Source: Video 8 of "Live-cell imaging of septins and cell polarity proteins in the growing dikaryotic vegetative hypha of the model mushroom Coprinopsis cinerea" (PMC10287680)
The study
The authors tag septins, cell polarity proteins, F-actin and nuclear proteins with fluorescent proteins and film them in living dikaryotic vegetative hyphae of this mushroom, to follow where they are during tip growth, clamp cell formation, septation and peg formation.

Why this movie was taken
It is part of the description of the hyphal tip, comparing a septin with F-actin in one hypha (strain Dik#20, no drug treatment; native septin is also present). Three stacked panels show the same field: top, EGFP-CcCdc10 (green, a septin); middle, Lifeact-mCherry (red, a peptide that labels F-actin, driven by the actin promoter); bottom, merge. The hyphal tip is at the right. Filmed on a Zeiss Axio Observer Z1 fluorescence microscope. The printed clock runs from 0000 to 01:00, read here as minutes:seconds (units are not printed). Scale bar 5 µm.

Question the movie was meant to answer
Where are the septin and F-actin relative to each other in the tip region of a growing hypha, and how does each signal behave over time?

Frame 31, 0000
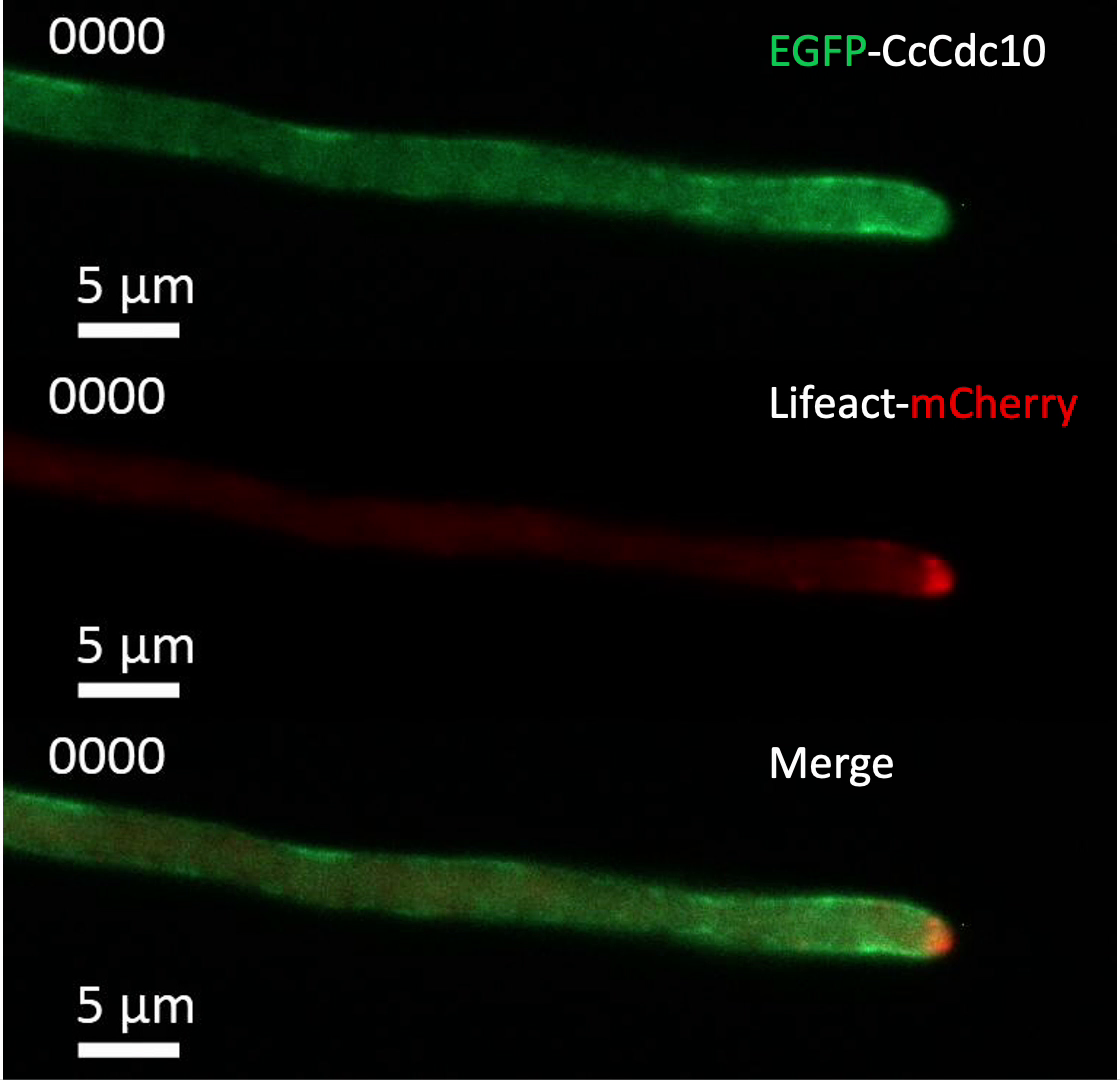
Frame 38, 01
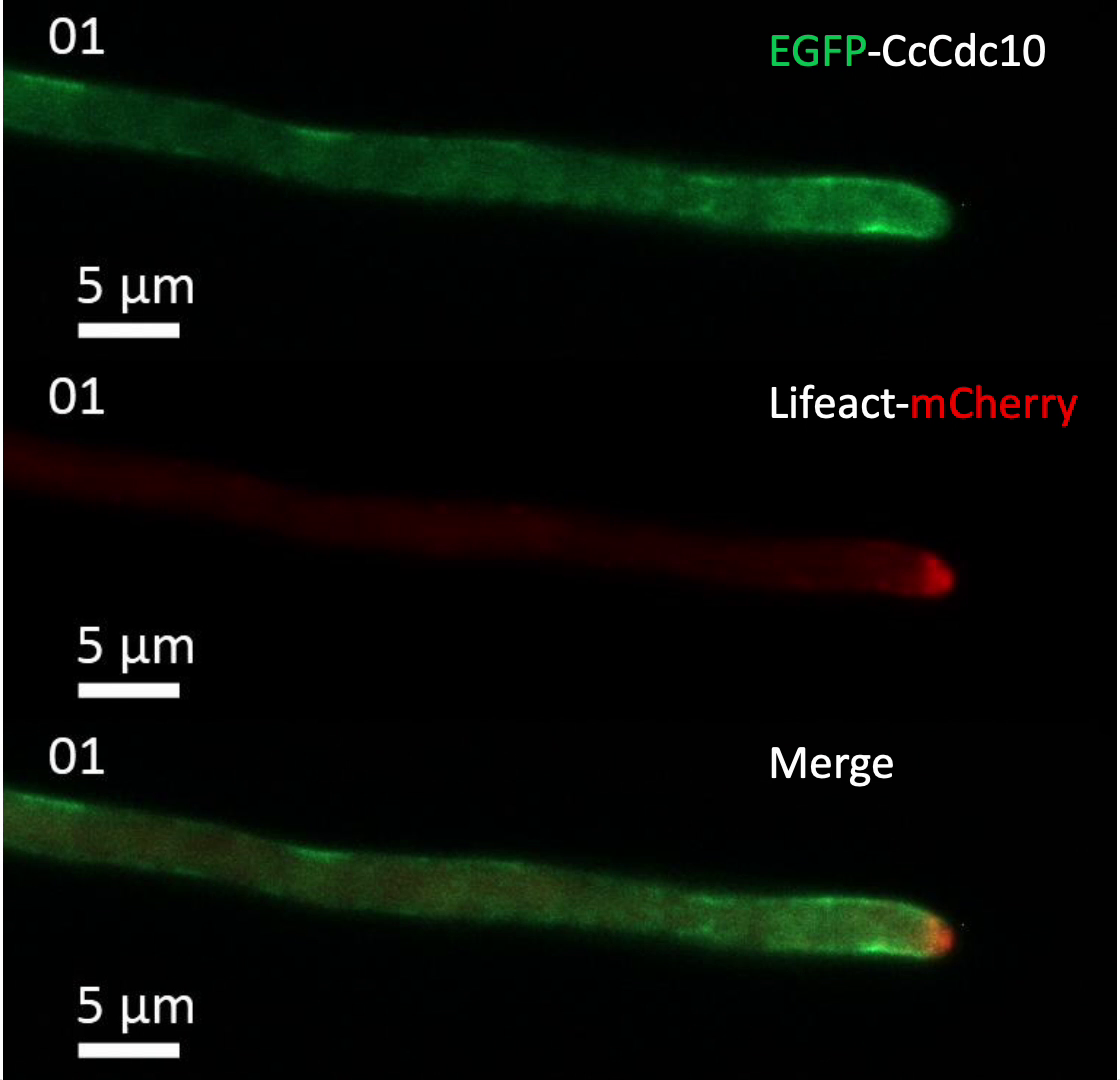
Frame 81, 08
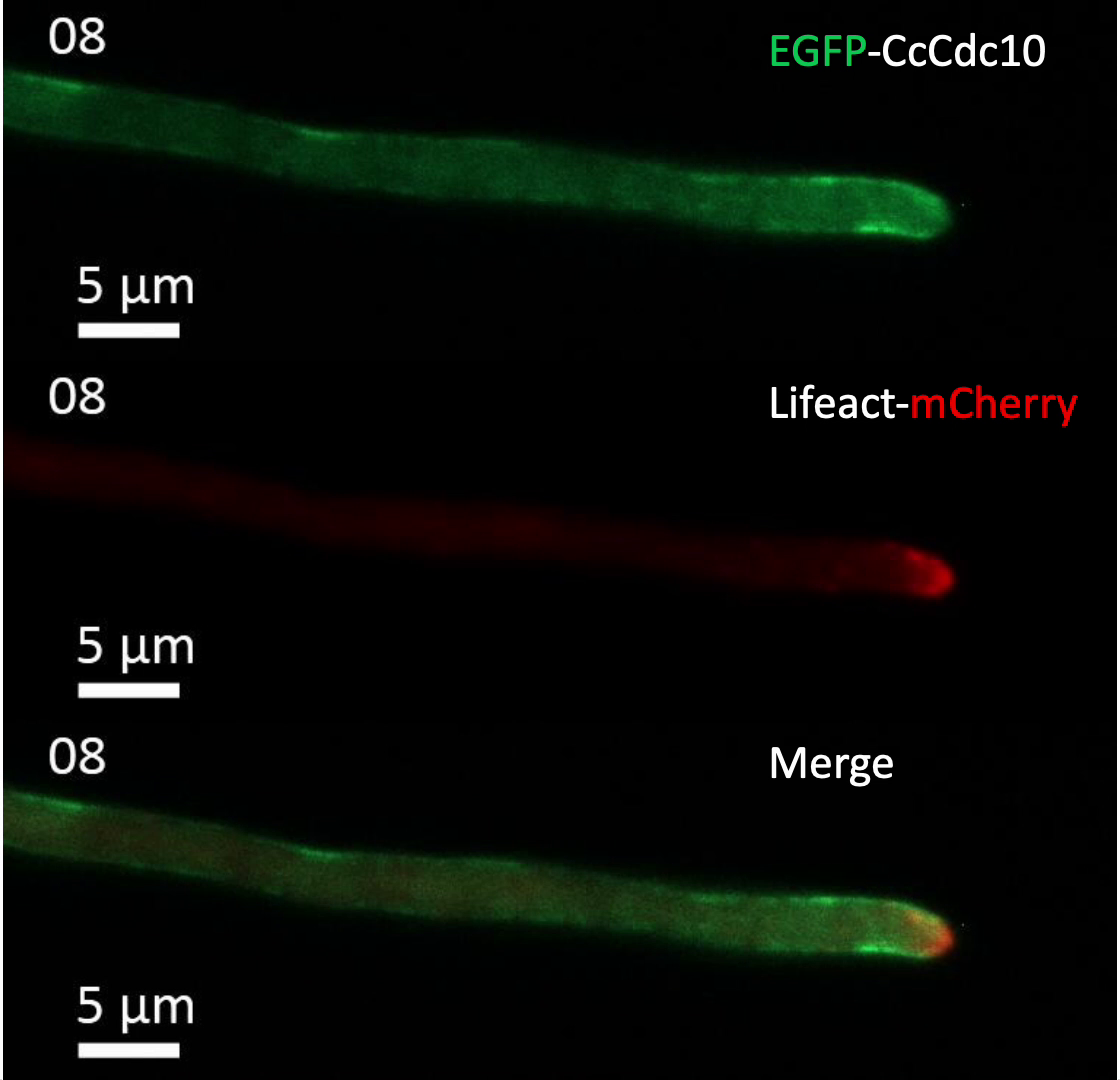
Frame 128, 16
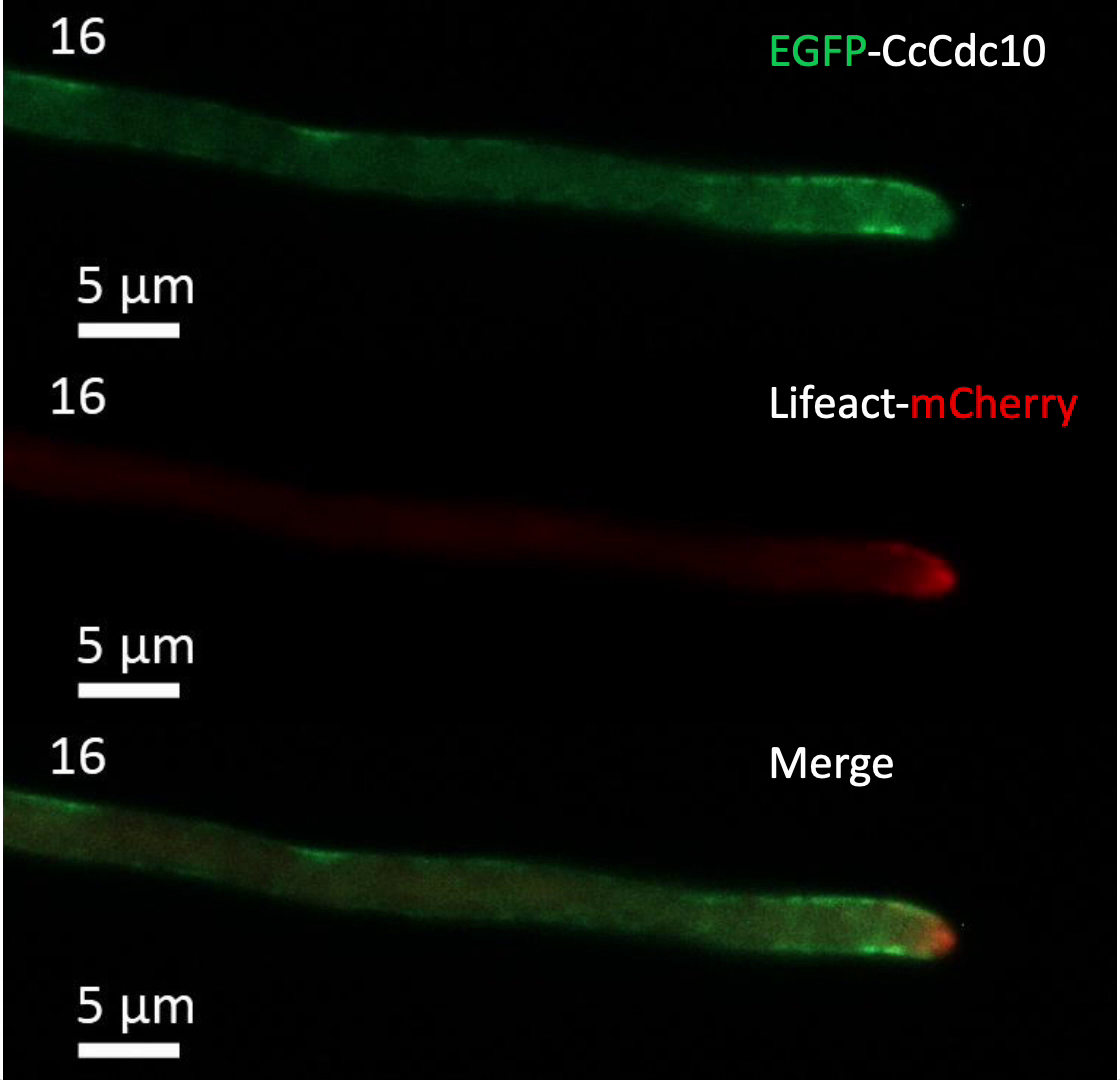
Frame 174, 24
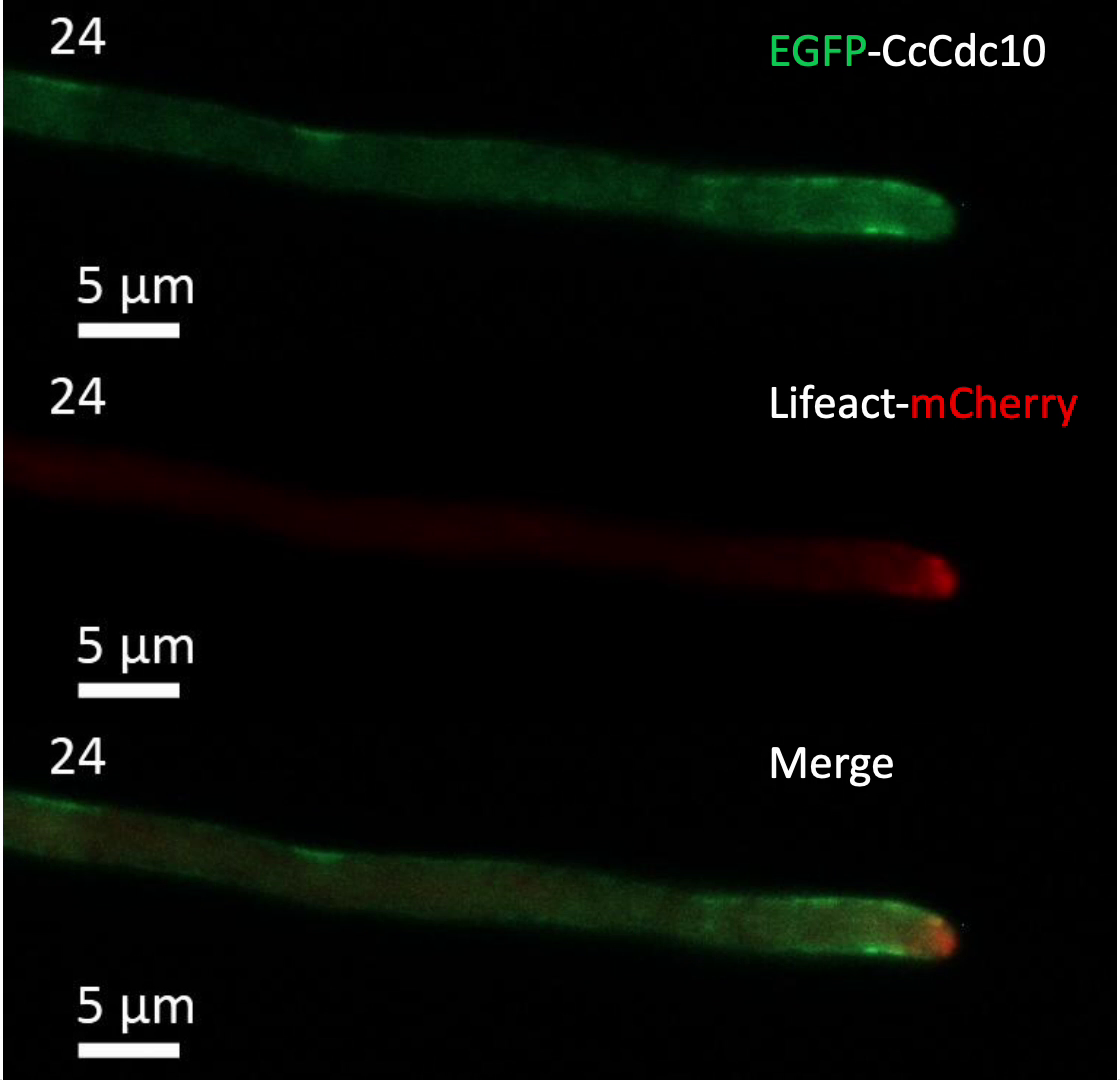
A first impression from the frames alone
A stepped diffuse septin gradient survives a minute, longer than free diffusion should allow. Seen: diffuse EGFP-CcCdc10 falls in two steps near 9 and 13 µm behind the apex. The steps stay at the same places, and the front-to-shaft contrast grows from about 1.6-fold to about twofold. Known: small soluble complexes normally diffuse several micrometres within seconds, so a sharp step in a free pool should blur. Inference: something maintains it, such as organelle exclusion, binding to out-of-focus cortex, or slow mobility of septin oligomers. Growing contrast during bleaching could also mean that the two zones exchange little or bleach differently. In some frames (for example 101, 282 and 302) diffuse Lifeact also seems brighter in the front region, which favours excluded volume or optical geometry over a septin-specific pool.

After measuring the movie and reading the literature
Brighter septin tip zone is probably surface blur
In one filmed mushroom filament the tip looks richer in "dissolved" septin for a whole minute, but the film was not optically sectioned and septin at the cell surface drops in the same region, so the pattern is probably surface septin blurred into the picture and is not evidence of a protein gradient that defies diffusion, although the deciding test cannot be run on this film.

The decisive tests are missing: this hypha (n = 1) was not sectioned, bleached or imaged with a free fluorescent protein. The cause below is therefore inferred.

Septins in this mushroom line the membrane behind the growing tip. The first reader saw that apparently dissolved EGFP-CcCdc10 is also brighter in the front, falling in two steps that last a minute, longer than free diffusion should allow.

SEEN. Along the middle of the hypha EGFP drops near 9 and 13 µm, at the same places in 3 of 3 time blocks. The 9 µm drop is modest, about twice the variation elsewhere; the 13 µm drop is the rear of a local peak; and an equal drop at 33 µm sits beside a cortical patch. Front-to-shaft contrast rises from 1.54 to about 1.75-1.80, not twofold. The background is clipped, and a hypothetical 20-24 grey-level pedestal would abolish the rise.

NOT SUPPORTED is that this is a free pool. The listed microscope has no optical sectioning, so the middle strip includes membrane above and below. The edge is brighter than the centre only in the front (1.18 at 5-9 µm, 1.05 at 9-13, 0.95 behind). In the sectioned film of the same septin (1 hypha), the centre at 5-9 µm is dimmer than at 14-24 µm in 4 of 4 time points, while the edge stays bright. The double step was found in 0 of 3 other movies where it could be sought; movie 12 has a gradual 1.3-1.4-fold rise. The paper places subapical septin on the membrane; a slow membrane sheet keeps an edge for a minute without any barrier.

AGAINST MY READING. Centre and edge profiles agree at r of about 0.95, but a soluble pool would give that too. By the end the edge excess at 9-13 µm is gone. In movie 2 the first 5 µm of the centre is bright, and 9-13 µm is dimmer in only 3 of 4 time points. Cross-section fits fail. Lifeact is also 1.2-1.5 times brighter in front, and diffuse Cla4 falls behind ~18 µm in movie 6, so shape or focus may be the main cause (25%).

The paper describes septin extending subapically and Fig. 2c shows the bright front, without an axial profile. Ustilago and Neurospora septins likewise form tip bands and collars or cortical fibres. Scale bars disagree about 1.8-fold.

Verdict for this hypha: an ordinary brightness zone, probably blurred cortical septin (65%); a soluble gradient is about 7%. Bleaching one side under confocal, with free mCherry, would settle it.

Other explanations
(1) Focus, thickness or excluded volume acting on both channels, ~25% as main cause. FOR: Lifeact is 1.2-1.5x higher in front, with a late drop at 11.6 µm; red-green agreement grows to r = 0.82; in movie 6 diffuse Cla4 falls beyond ~18-22 µm, and Cdc3 falls there too at some time points. AGAINST: early G/R is not flat; Lifeact binds actin, so it is no clean volume marker. Untestable here: no free protein, no brightfield in movie 8.
(2) Genuine soluble septin gradient held by slow oligomers or a barrier, ~7%. FOR: front EGFP bleaches slightly slower; movie 12 shows a modest tip-high EGFP/Lifeact ratio (1.31 falling to 1.06 at clock 05). AGAINST: no central excess at 5-9 µm in 4 of 4 sectioned time points (1 hypha). Needs a bleach test; cannot be run.
(3) Low exchange or differential bleaching explains the contrast rise, ~3%: a clipped black level can produce it alone, though that clipping size is assumed.
(4) Drift, shading or splicing: unlikely; steps move <1 µm and sit at cell features.

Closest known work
Nearest: PMC10287680 (source, opened): subapical extension of septin on the membrane plus cytoplasmic septin; the bright front is visible in Fig. 2c. What is left: only the axial profile numbers. PMC2946335 (Ustilago maydis, passages opened): septin tip band and Sep4 fibres near the cortex and not through mid-cytoplasm in z-sections; same cortical location, different species, no axial step. PMC3653863 (Neurospora, passages opened): subapical and extended subapical septin collars; same kind of tip zone, no persistent diffuse step. Seven searches (36 and the source) gave no paper on a soluble septin gradient in hyphae, by title and abstract only.

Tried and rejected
Disc-plus-shell fits: degenerate, not used as proof. Texture persistence: EGFP 0.66 and Lifeact 0.63 after ~50 s, so it does not separate septin from Lifeact. First traces of movies 2 and 6 failed or followed the wrong line and were replaced. In movie 12 the last two sampled time points were dropped because the tip has left the field. The first bin of movie 5 was dropped (wrong tip position). Contrast growth as biology: removable by an assumed pedestal. Whether the steps follow the tip: untestable, advance only ~0.4-0.55 µm.

